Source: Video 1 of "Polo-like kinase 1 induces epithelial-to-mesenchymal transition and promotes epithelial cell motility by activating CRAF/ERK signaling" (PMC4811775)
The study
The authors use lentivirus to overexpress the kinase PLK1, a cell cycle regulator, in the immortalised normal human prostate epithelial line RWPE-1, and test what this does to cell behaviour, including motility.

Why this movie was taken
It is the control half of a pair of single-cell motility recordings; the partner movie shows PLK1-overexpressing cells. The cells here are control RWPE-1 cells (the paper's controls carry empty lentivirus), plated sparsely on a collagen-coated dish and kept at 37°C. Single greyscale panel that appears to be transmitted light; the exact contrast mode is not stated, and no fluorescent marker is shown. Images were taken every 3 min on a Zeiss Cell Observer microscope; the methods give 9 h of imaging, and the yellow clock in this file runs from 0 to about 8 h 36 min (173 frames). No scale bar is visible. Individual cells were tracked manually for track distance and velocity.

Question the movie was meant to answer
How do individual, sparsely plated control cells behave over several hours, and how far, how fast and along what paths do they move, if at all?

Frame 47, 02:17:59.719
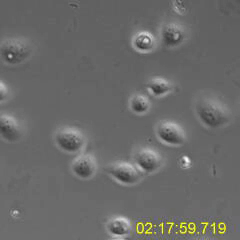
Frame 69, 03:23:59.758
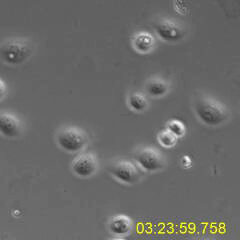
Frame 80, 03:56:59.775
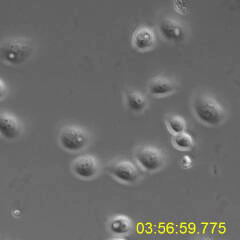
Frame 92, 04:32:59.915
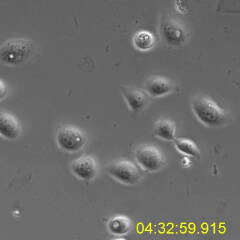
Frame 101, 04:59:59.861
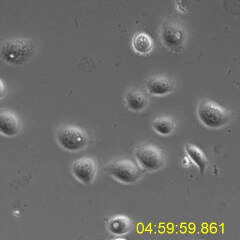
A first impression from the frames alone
Sisters part along the mother's pre-mitotic long axis, even when the division axis was across it. Seen: before rounding, the second-division mother was elongated and tipped along an upper-left to lower-right line (frames 9-50). It divided roughly across that line (frame 69). The pair then swung round (frames 74-80), and the sisters crawled apart along the mother's old line (frames 84-101). The right-hand mother lay along a similar line (frames 1-99). Her daughters start on a steeper axis (frame 120), rotate toward hers by frames 148-163, and the upper one grows a long tip on the side where the mother once had her drawn-out end. Known: in other adherent cells, retraction fibres and residual adhesions kept through mitosis can guide spindle orientation and daughter re-spreading. Inference: an adhesive footprint or matrix track may store the mother's polarity and correct the pair's axis after cytokinesis, even when the spindle did not follow it. That would make post-mitotic travel directional. Only two pairs can be scored, and both mothers shared a similar orientation.

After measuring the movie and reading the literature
Sister cells swing toward mother's old axis
In 2 of 2 measurable divisions of prostate epithelial cells, newborn sisters turned until they lay roughly along the direction their mother had pointed before rounding up, but the two mothers shared that direction, so nothing here shows that the mother's shape steered them.

Adherent cells round up to divide, then flatten again. In many lines retraction fibres tie the rounded mother to her old outline and daughters respread along them (PMC7614879). The first reader proposed that the mother's old axis also corrects the pair after an off-axis division and directs sister travel.

The decisive check gives no support. Both mothers pointed the same way, and when each pair is compared with the other pair's mother the match is about as good; the third pair fits the wrong mother slightly better than its own. Two cases with one shared direction cannot separate memory from a local or field-wide direction.

The rotations themselves are seen. The second-division sisters start 79-86 degrees from their mother's axis, swing through vertical over about an hour, and part along a line within 0-25 degrees of it, the bridge between them stretching until about frame 100. The third pair divides 35-46 degrees off, obliquely rather than across, remains 25-36 degrees off for over an hour, and then turns to within 4-17. Thus 2 of 2 finish near the mother's axis, but only 1 of 2 divided across it. Drift is small and cannot rotate a pair.

Other measurements weaken the story. Mother 2 was barely elongated; her axis flips at a high segmentation threshold, and round metaphase cells score 1.06-1.12 in aspect by the same method, though her tail is visible by eye. The first-division pair, which the reader did not score, turned 94 degrees in the opposite sense and finished at 33; its mother's shape was not recorded. Large swings therefore occurred in 2 of 3 isolated pairs. That pair's end direction argues against one strict field direction, yet bystanders show some shared bias.

Geometry competes as well. The second pair's lower-left daughter abuts a neighbour before swinging away. The third pair's main turn accompanies a rightward protrusion of its lower sister. The third pair largely overlies its mother's outline, but the second pair's lower daughter lies mostly beyond hers. No fibres or tracks were visible under mitotic mothers, though fine ones may be unresolved.

The partner movie gave no scorable division. The source paper uses Video 1 for migration; Figures 1 and 2 show no lineage or division axis. What remains new beyond PMC7614879 is an in-plane swing in two pairs, cause untested; Mali et al. 2010 may already cover it but was inaccessible.

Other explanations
The percentages are rough, and the first three rivals together make up the 70% given to non-memory causes.
1. Generic swing ending by chance (about 25%). For: pair 1 turns 94 degrees. Against: both scorable pairs end near their mothers.
2. Neighbour contact or open space (about 25%). For: pair 2's lower-left daughter abuts a neighbour at frames 69-74, just before swinging away. Against: mother 3 had no such neighbour; halos make contact uncertain.
3. Shared field direction, such as collagen alignment or flow (about 20%). For: the swap test; both mothers near 140-150; cells at x<140 cluster at 163, R 0.61, though these are repeated measures of few cells and shading may contribute. Against: pair 1 ends at 33 and tracked objects spread from about 95 through 176 to 1 (that list includes some debris and merged cells).
4. Footprint or retraction-fibre memory, the reader's idea (about 30%): see best_explanation.
5. Drift, splice or tracking artefact of the rotation itself: unlikely (under 3%); checks.

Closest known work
PMC7614879 (opened; MCF10A): the nearest. It states that retraction fibres keep a memory of interphase shape, daughters respread along them into the mother's footprint, and control cells correct spindle tilt relative to the substrate as they respread. Same: non-transformed human epithelial cells returning toward the mother's layout. Different: shape overlap was scored with displacement and orientation removed, and the correction is out of plane. Left as new: an in-plane swing toward the mother's axis followed by separation along it, in 2 pairs, cause untested. It cites Mali et al. 2010 (Biophys J, programmed spreading of daughter cells and motility), possibly closer; I could not open it.
PMC4910015 (opened; HeLa): edge retraction guides the spindle axis; prediction within 30 degrees succeeds in only 44.4% of cells below 1.3 ellipticity, compatible with weakly elongated mothers dividing off-axis. Concerns the division axis, not later sister axis.
PMC4931277 (opened): mother shape biases daughter fate in zebrafish, not migration.
PMC7521479 (abstract only): interphase axis and spindle orientation.

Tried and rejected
Swap control and window sensitivity: offsets robust to mask threshold 2-3 and late window, but not specific to the own mother. Two bottom-chain divisions (frames 154, 163-165): daughters remain in contact, movie ends. Left-edge division (frames 126-128): cut by frame edge. Video 2: no scorable division. First automatic tracker for pair 1 locked onto halo background; replaced by seeded minima. Averaging mitotic frames for retraction fibres: none visible. First bystander script crashed; redone.

